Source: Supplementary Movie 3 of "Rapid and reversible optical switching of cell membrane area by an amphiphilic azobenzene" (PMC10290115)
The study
The authors made Azo-SO3H, a water-soluble amphiphilic azobenzene whose form (E or Z) is set by UV or visible light. They test how it interacts with the plasma membrane of living mammalian cells, mainly human red blood cells, using free-floating cells, micropipette aspiration and adherent cell lines.

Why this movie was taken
It records the addition of Azo-SO3H to red blood cells, before the light-switching experiments. The cells are human, freshly taken by finger prick and washed. Single panel, greyscale, apparently transmitted light with no fluorescent marker named; many cells are out of focus. A clock is printed top left, running from 0.0 to 53.2 s over 134 frames (about 0.4 s apart). Scale bar 20 µm. The paper does not state the moment of addition within the clip, the concentration for this movie or the illumination; other free-floating experiments used 1.0 mM in DMEM. No light switching is mentioned for this movie.

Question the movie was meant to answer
Does adding Azo-SO3H affect the red blood cells, and if so how and how soon?

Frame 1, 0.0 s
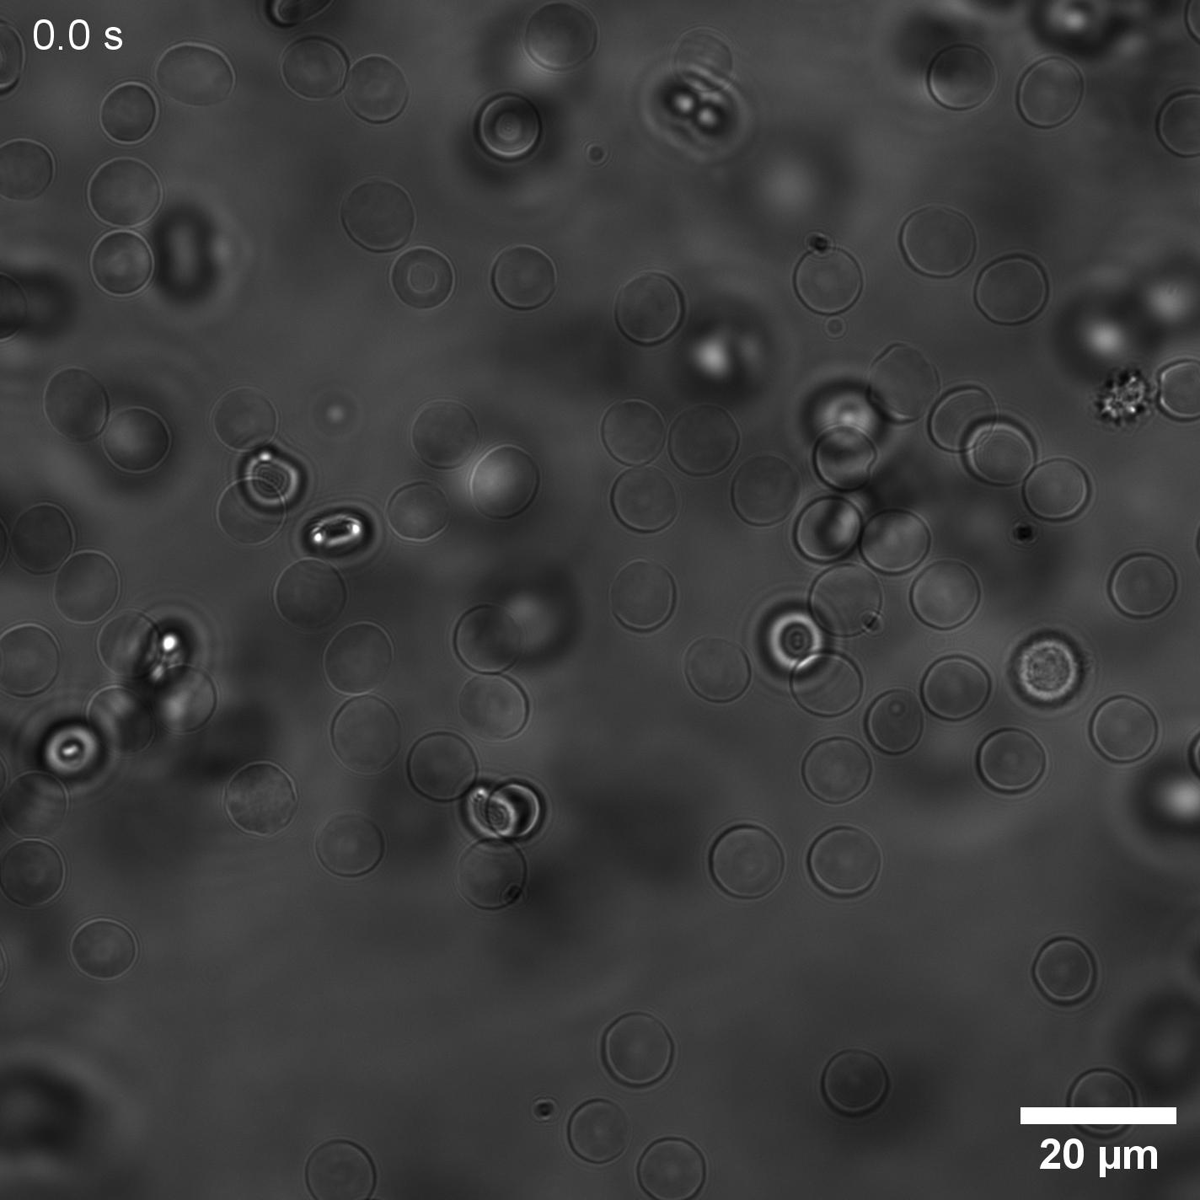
The system is human red blood cells, each a haemoglobin solution enclosed by a lipid bilayer pinned to a spectrin–actin skeleton, with no nucleus or organelles. A resting cell has more membrane than its volume needs, so it sits as a flexible biconcave disc. That shape depends on the area balance between the two leaflets and on osmotic balance, so it is a sensitive readout of anything entering the membrane. In other work, anionic amphiphiles such as SDS enter the outer leaflet and make red cells crenate into spiky echinocytes, then spheres and lysis at higher doses (PMC11987960). Azo-SO3H, with its sulfonate head, might act similarly; this movie asks whether it does and how fast.

Most cells now look like resting discs: smooth, round and roughly 8–9 µm across, many with a faint central ring consistent with the dimple. They probably have settled flat near the glass, while blurred cells lie at other depths and a few stand tilted or edge-on. A few are already altered: one is crenated, the disc beside it and another nearby each have a notch in the rim, and one is granular, perhaps a spiculated red cell or a leukocyte. Contrast comes mainly from refractive index, and these thin outlines alone cannot prove haemoglobin is retained. Nothing here shows whether the compound has arrived.

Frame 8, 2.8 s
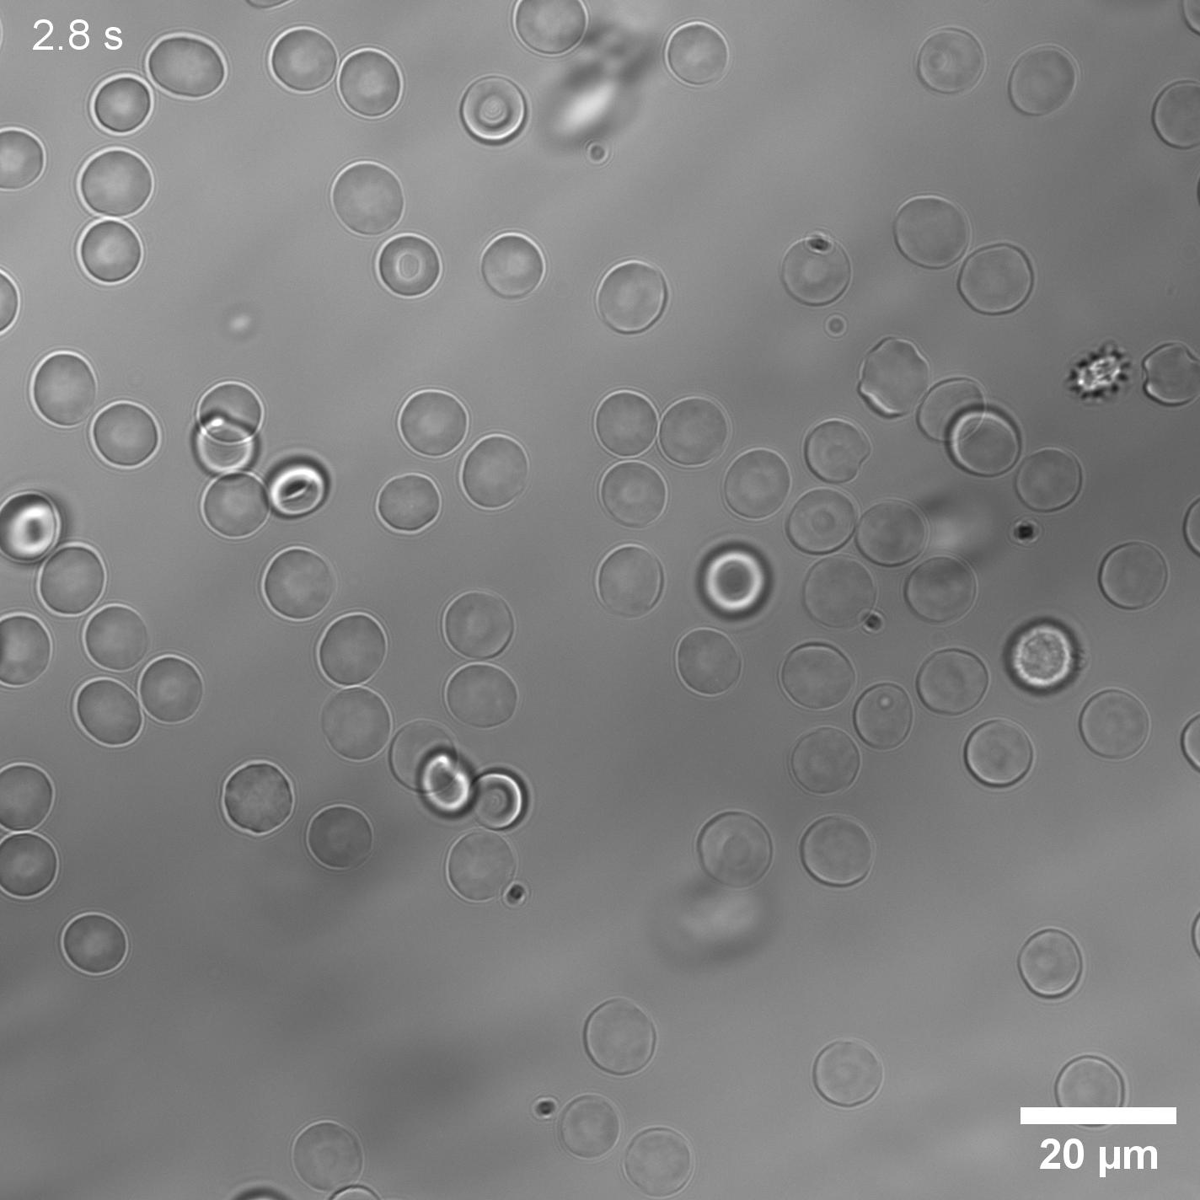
The red cells have just been hit by a burst of fluid flow, probably the Azo-SO3H being added, though arrival of the compound itself cannot be seen. Little happens until 2.0 s. By 2.4 s the suspended cells are smearing and shifting, and by 2.8 s most have been swept away. The flat discs keep their neighbours and move together by only about 2 µm, supporting the earlier guess that they rest on the glass and showing that they largely hold against this flow.

Most settled cells remain smooth and keep their diameter, so there is no general crenation or lysis. The notched discs and their angular neighbour stand out more clearly now, but the notches were present at 0.0 s, before any flow, and the blurred cell that half hid one of them has been swept off. They therefore report neither shear nor the amphiphile. The cell that was already spiky has shifted and looks elongated, probably because it has tilted. The stronger outlines accompany an abrupt illumination change, so they do not indicate altered haemoglobin content.

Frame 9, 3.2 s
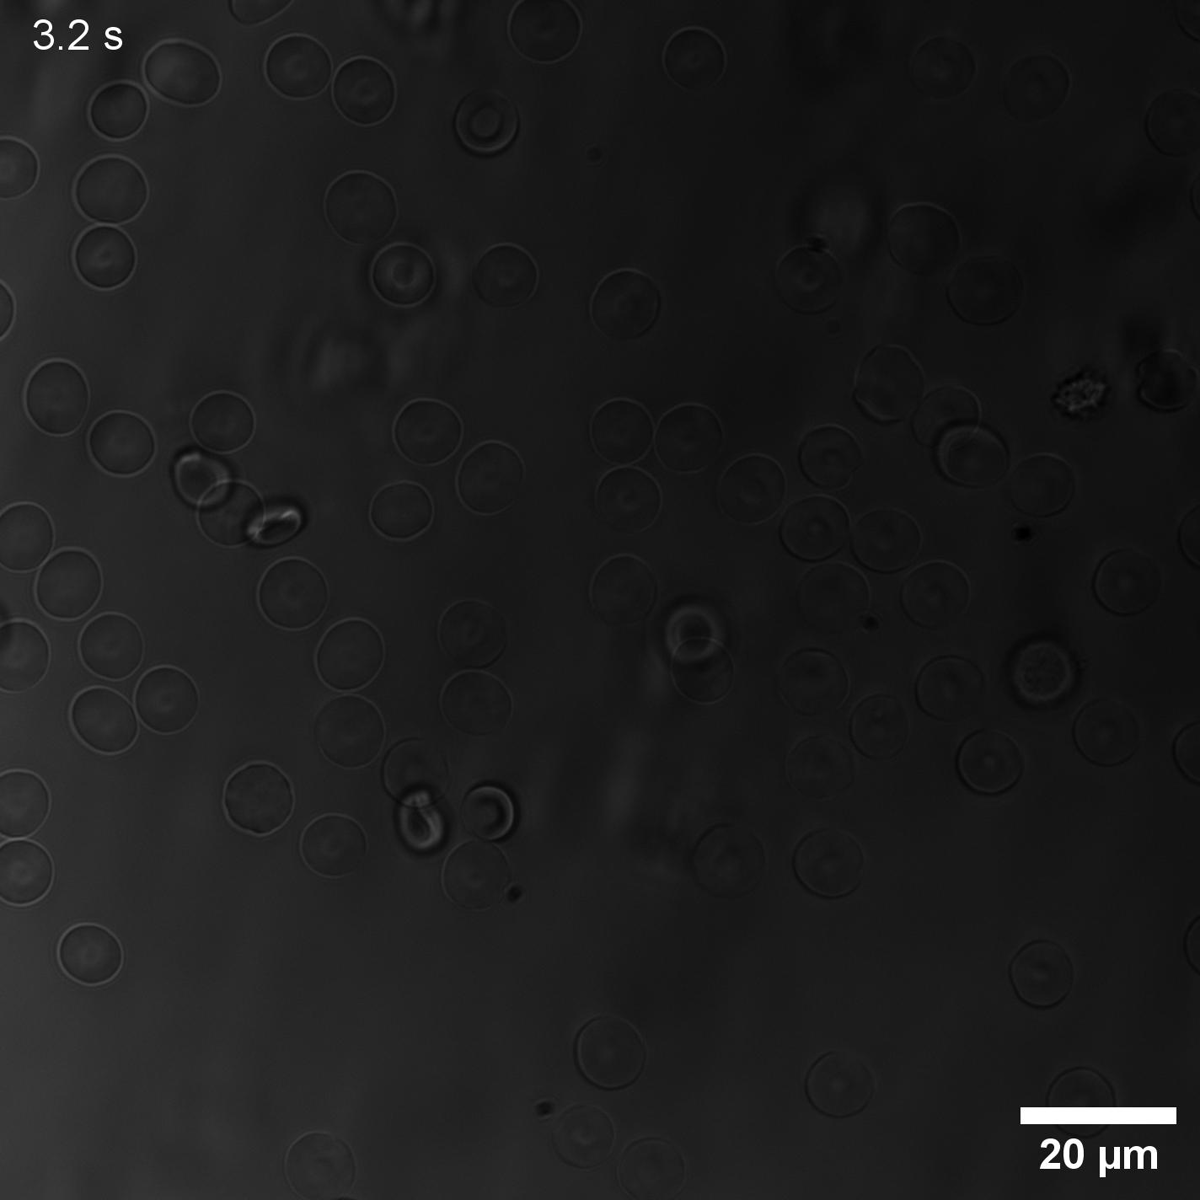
The settled red cells are being dragged slowly over the glass while their membranes keep their shape. The discs shift the same way by about 1–2 µm, but unequally, and one scalloped disc stays in place while its neighbours move. The cells are therefore sliding individually, which a moved dish would not produce; the small fixed specks cannot show this, as they may lie in the optics. My earlier note overstated their hold: most are only loosely attached, in the slow fluid near the surface. A cell above this layer travels about 8–9 µm in a similar direction in 0.4 s, as expected if flow is faster away from the glass.

The notched discs and the angular neighbour keep their outlines in the dimmer image, as expected for shapes that were there from the start. Diameters hold, with no general crenation or lysis. Cells and background darken together, perhaps because the pipette or liquid surface blocks light, so this does not report haemoglobin loss or compound arrival.

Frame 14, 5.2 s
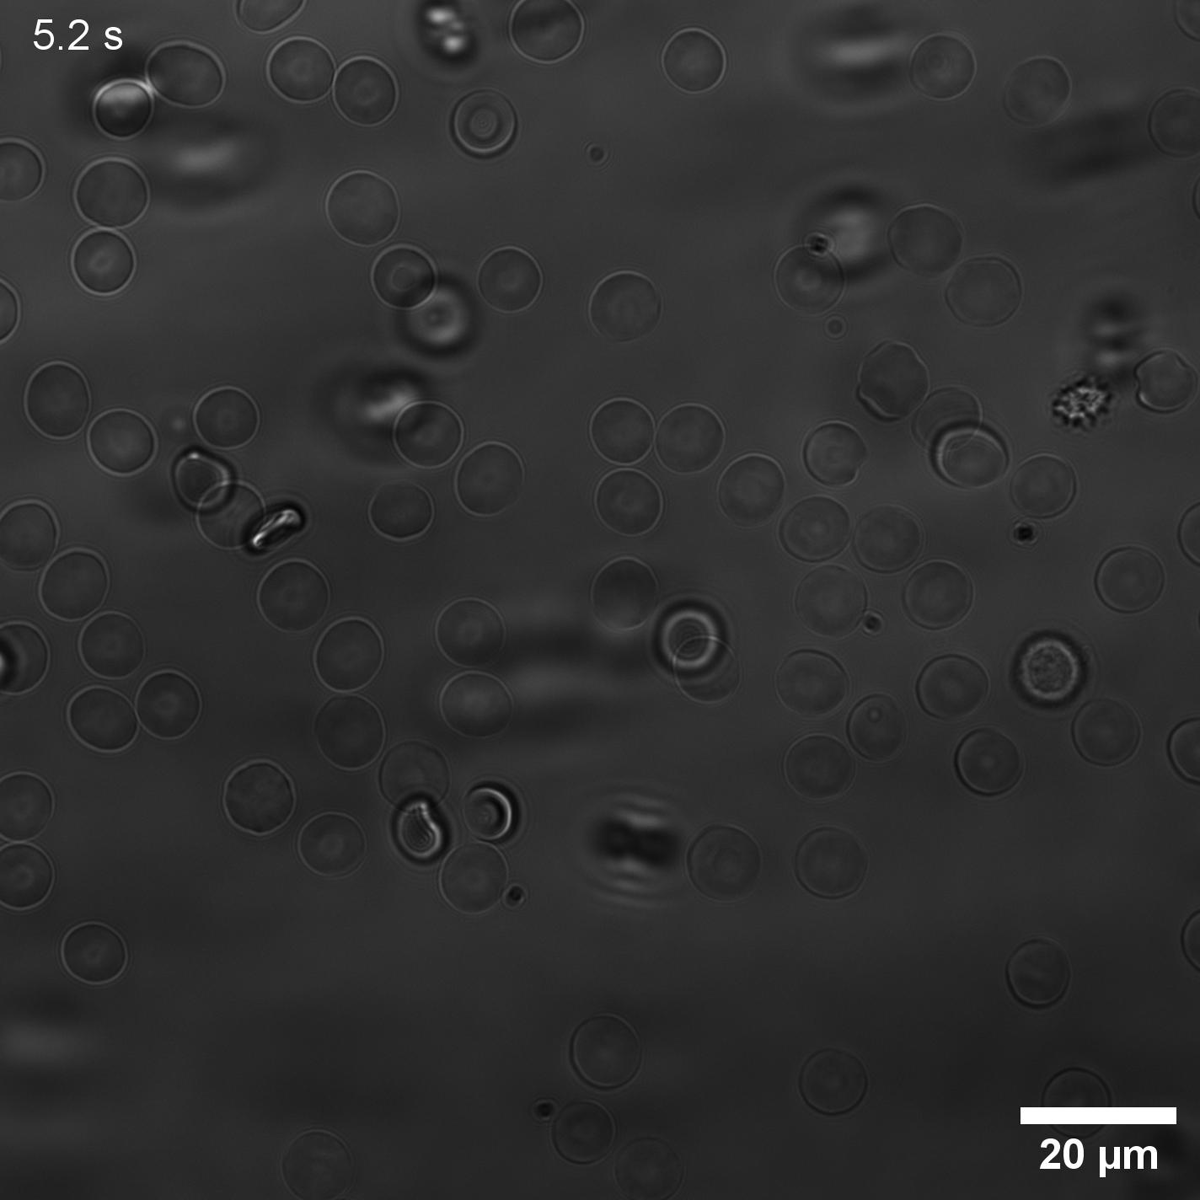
The suspended red cells are being carried by a weakening, swirling flow, while the settled cells stay almost in place and keep their diameter. Suspended cells streak past at 3.6 s, become trackable from 4.0 to 4.8 s, then smear along a different direction at 5.2 s, suggesting unsettled mixing after the addition. A tilted cell in the settled layer swings edge-on and briefly shows a dumbbell profile, evidence that it keeps its biconcave shape and rocks as a whole.

The cell beside the spiky one still has its indentation, its angular neighbour is still scalloped, and another disc nearby keeps its small nick. Since the notches were there before the flow began and have not visibly deepened, they are probably standing variation, such as contact, handling or early crenation on glass, and not a response to Azo-SO3H. Most discs remain smooth about 3 s after the first pulse, with no general crenation or lysis, so either little compound has reached this layer or it has not yet acted.

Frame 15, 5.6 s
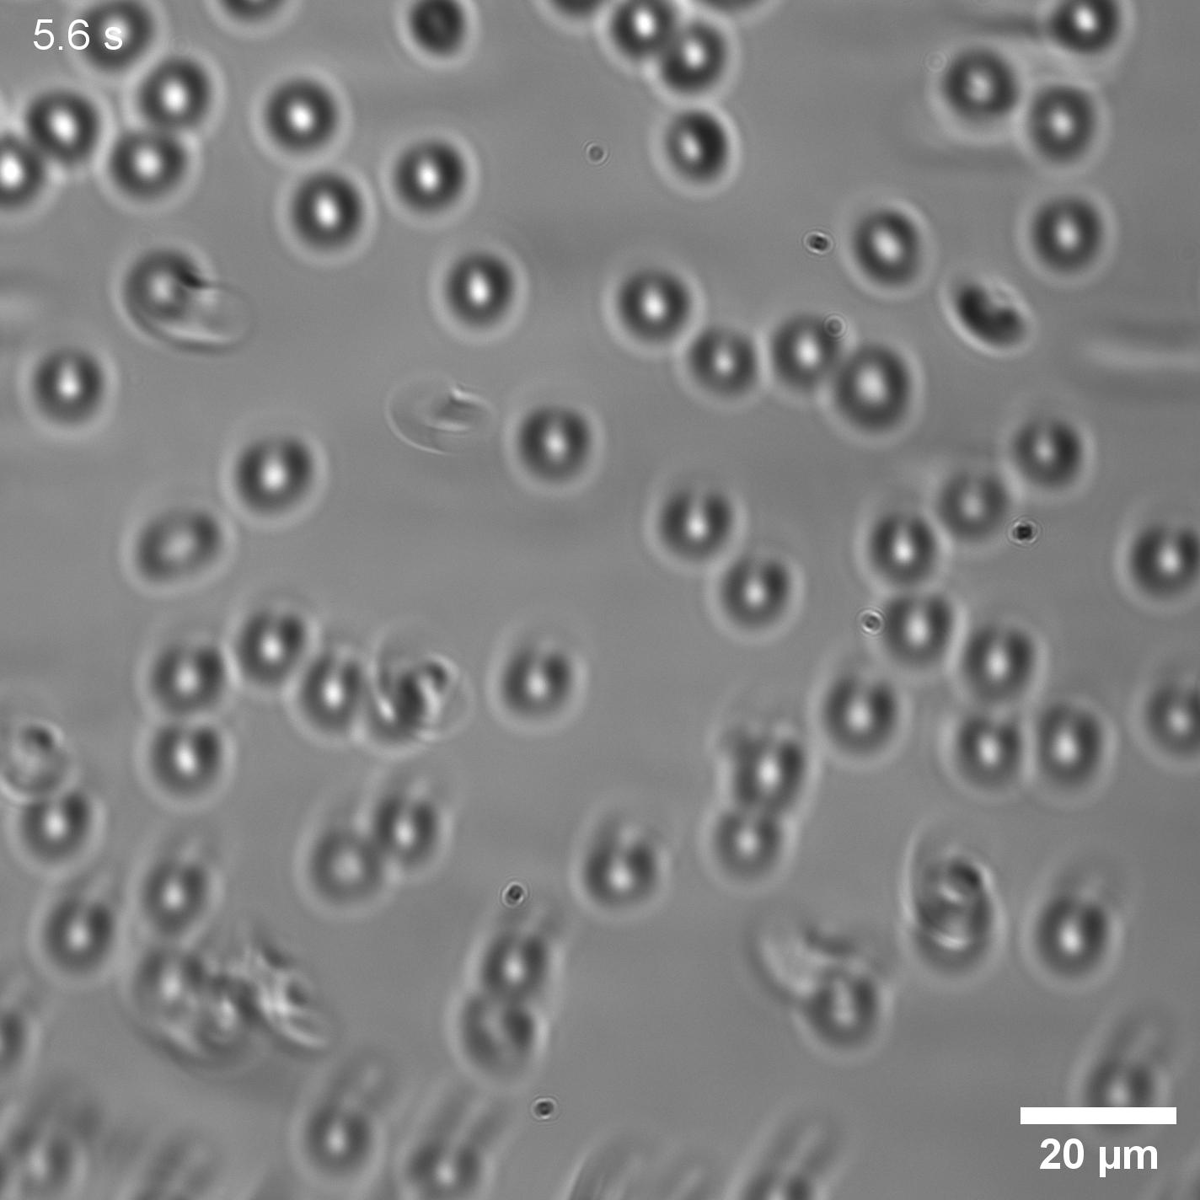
The settled red-cell layer is disrupted within 0.4 s, probably by a second, stronger pulse of flow. Its neighbour pattern is gone, the spiky and granular cells are no longer where they were, and cells at the lower edge streak obliquely while those higher up are hardly smeared. Almost all the cells now share the same blur, so they still lie at one height, as a layer lifted together would, or as another patch of the settled layer would if the dish were pushed sideways and out of focus. Small specks stay sharp and fixed, but they probably lie in the optics and cannot separate these possibilities. This could be the main Azo-SO3H addition, making the 2.4 s pulse perhaps only a preliminary disturbance.

Most cells remain round, with a dark annulus and bright centre consistent with out-of-focus biconcave discs; defocus and brighter light could produce that contrast, and could hide fine spicules. A few are kidney-shaped, stretched or folded, including a faint one drawn out to about 14 µm. Shear on tethered, flexible cells is likely; lysed ghosts are possible, but in-focus cells already looked faint. The notched cells cannot be followed.

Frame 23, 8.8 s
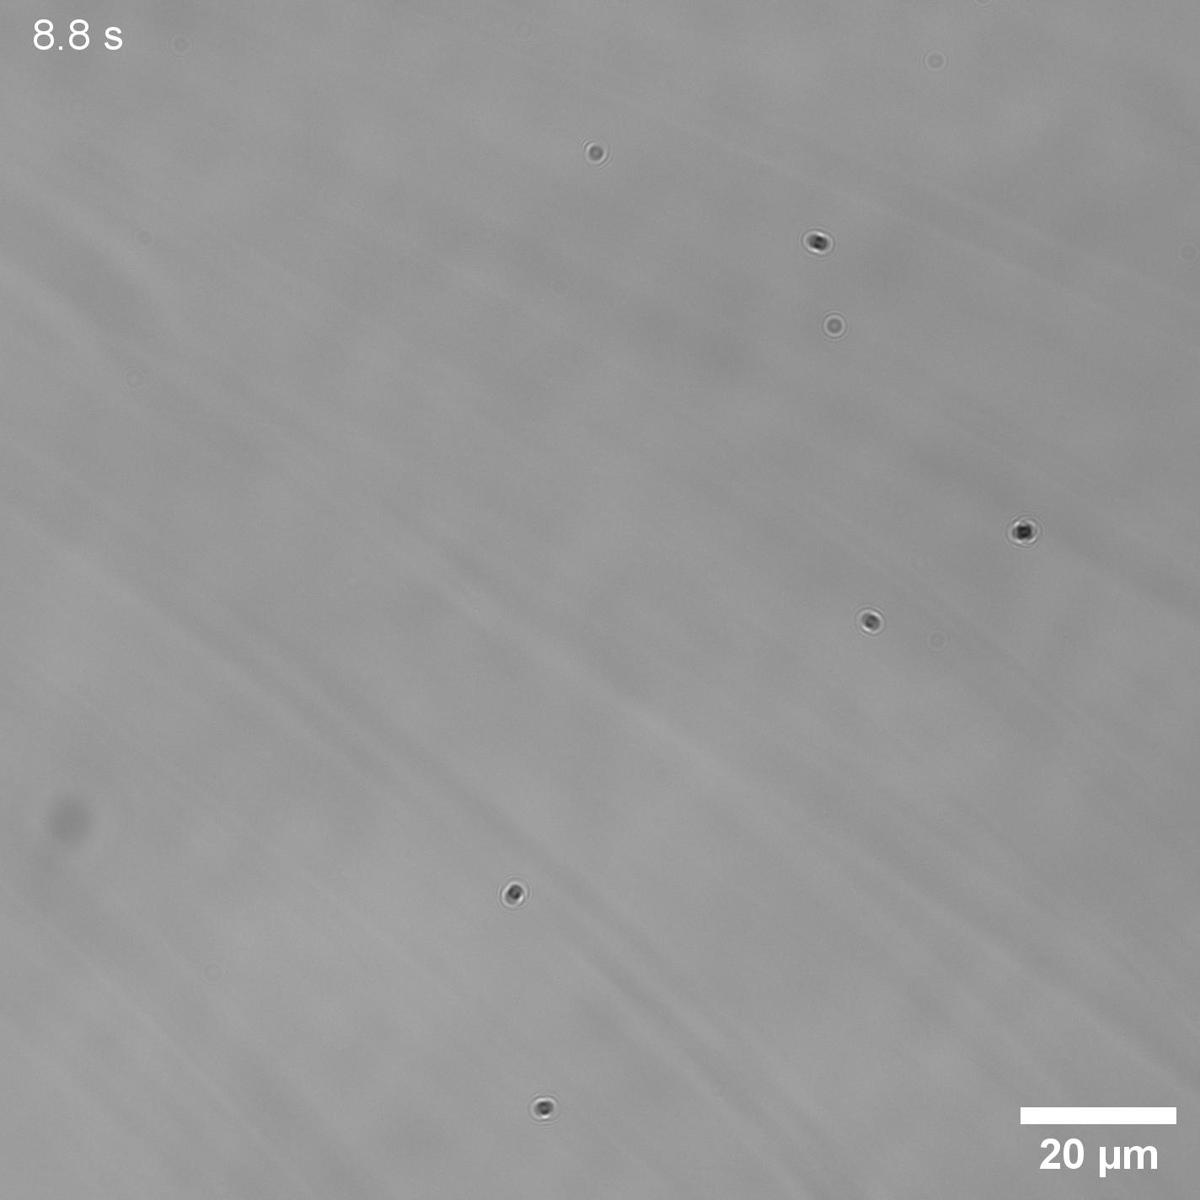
The red cells are now swept past in fast flow, and the few that can be read just after this pulse are probably still smooth discs. By 6.0 s the layer seen at 5.6 s is gone and cells pass only as streaks, so this flow probably marks the main Azo-SO3H addition. Weak adhesion and stripping explain the loss best, although a change of focus could contribute, since fixed specks probably lie in the optics. Mass lysis is unlikely, because whole cells keep passing.

At 6.4 s five cells near focus are drawn into streaks about 35 µm long, with paired smooth rims and rounded ends. A spiculated cell smeared this way should leave several fine parallel lines across its width; these show none, so crenation had probably not begun in them about 0.8 s after the pulse started. At 8.0–8.4 s other intact-looking cells drift through, drawn out by motion rather than truly elongated, but too blurred to exclude spicules. At 8.8 s faint streaks run along a new diagonal, suggesting surging, recirculating flow, perhaps from pipetting.

Cells settling later will probably be different individuals, making any before-and-after comparison one of populations.

